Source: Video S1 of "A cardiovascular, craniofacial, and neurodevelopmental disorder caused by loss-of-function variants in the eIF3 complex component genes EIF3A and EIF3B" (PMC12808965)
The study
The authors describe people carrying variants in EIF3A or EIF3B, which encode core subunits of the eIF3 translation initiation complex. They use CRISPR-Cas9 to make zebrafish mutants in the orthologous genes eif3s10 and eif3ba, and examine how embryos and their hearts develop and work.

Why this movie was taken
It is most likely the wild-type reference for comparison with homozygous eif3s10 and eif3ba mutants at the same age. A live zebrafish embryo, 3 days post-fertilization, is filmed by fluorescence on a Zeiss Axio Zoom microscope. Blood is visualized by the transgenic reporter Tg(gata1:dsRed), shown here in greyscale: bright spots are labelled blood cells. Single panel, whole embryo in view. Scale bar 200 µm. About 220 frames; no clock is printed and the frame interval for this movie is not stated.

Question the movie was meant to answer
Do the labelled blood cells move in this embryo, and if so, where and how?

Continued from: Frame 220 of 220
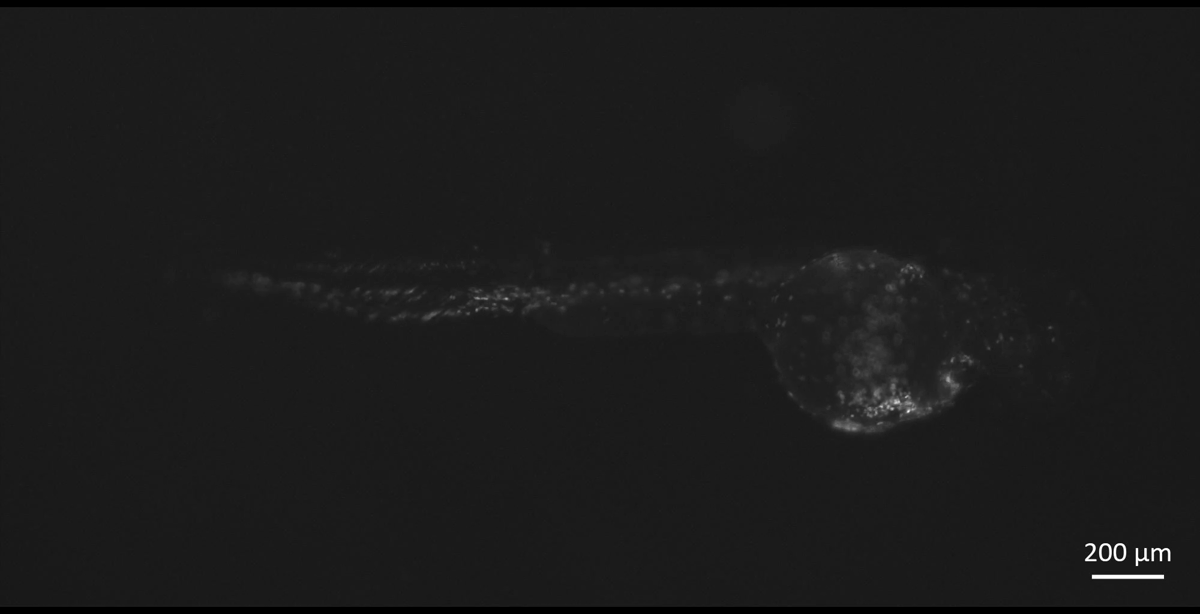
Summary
The heart drives red cells around a closed loop: inflow side, forward compartment, outflow vessel, body, then back across the yolk. By frame 8 cells pack into the forward compartment, by frame 11 it is full and still, and by frame 15 it has largely emptied while the inflow side refills. This cycle repeats every 14.2 frames on average, giving 15 beats by frame 220 with no skipped beat. Each emptying is followed within about three frames by a tailward surge in the caudal artery, which identifies the forward compartment as probably the ventricle.

The venous side runs in the opposite direction. Caudal vein cells move headward, and head blood gathers at the dorsal front of the yolk before creeping ventrally in the common cardinal vein. The ventral collection keeps its outline while its cells are replaced, and dims by about a tenth late on, so no progressive pooling appears.

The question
Yes, labelled blood cells move, and the movie answers this clearly for heart, tail and yolk. At the front of the yolk they move in pulses between two regions. In the caudal artery they travel tailward, about 14 µm per frame during each surge and 4 µm between surges, and do not reverse. In the caudal vein they travel headward at roughly 4–6 µm per frame, with only weak pulsing. Over the mid-yolk they creep ventrally by about 14 µm per beat. In the outflow vessel they shoot away from the heart with each stroke, then slip partly back (frames 43–52, 128–137, 157–166). Moving cells could not be resolved in intersegmental or dorsal longitudinal vessels: the dorsal row of spots stays fixed throughout. In one companion movie, whose genotype is not printed, the heart region moves but trunk cells show no net displacement, so the contrast is with sustained flow here. Without a frame interval, heart rate cannot be given; without a genotype label, wild-type identity remains inferred.

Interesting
1. Cells in the outflow vessel slip back tens of micrometres between strokes, although arterial cells in the tail do not reverse. I am fairly sure of the movement, not of its cause: an immature outflow valve, recoil of an elastic outflow wall, or the relaxing ventricle drawing the vessel back. High-speed light-sheet imaging with an endocardial marker would separate these and show whether blood re-enters the ventricle.

2. Venous cells over the yolk creep while heart cells streak, and they slow from about 22 µm per beat dorsally to 6 µm near the ventral collection. A widening vein would slow blood this way, but these cells might lie along its margin. Faster imaging with a vessel reporter such as kdrl:GFP and cell tracking would test it.

3. Many spots stay fixed: the dorsal row, several in the trunk and a pair at the rear yolk edge. They could be red cells stuck in blind vessels, extravascular labelled cells, or autofluorescent pigment cells. Their immobility is certain; their identity is unknown. Imaging a sibling without the transgene, and confocal imaging with an endothelial marker, would decide.

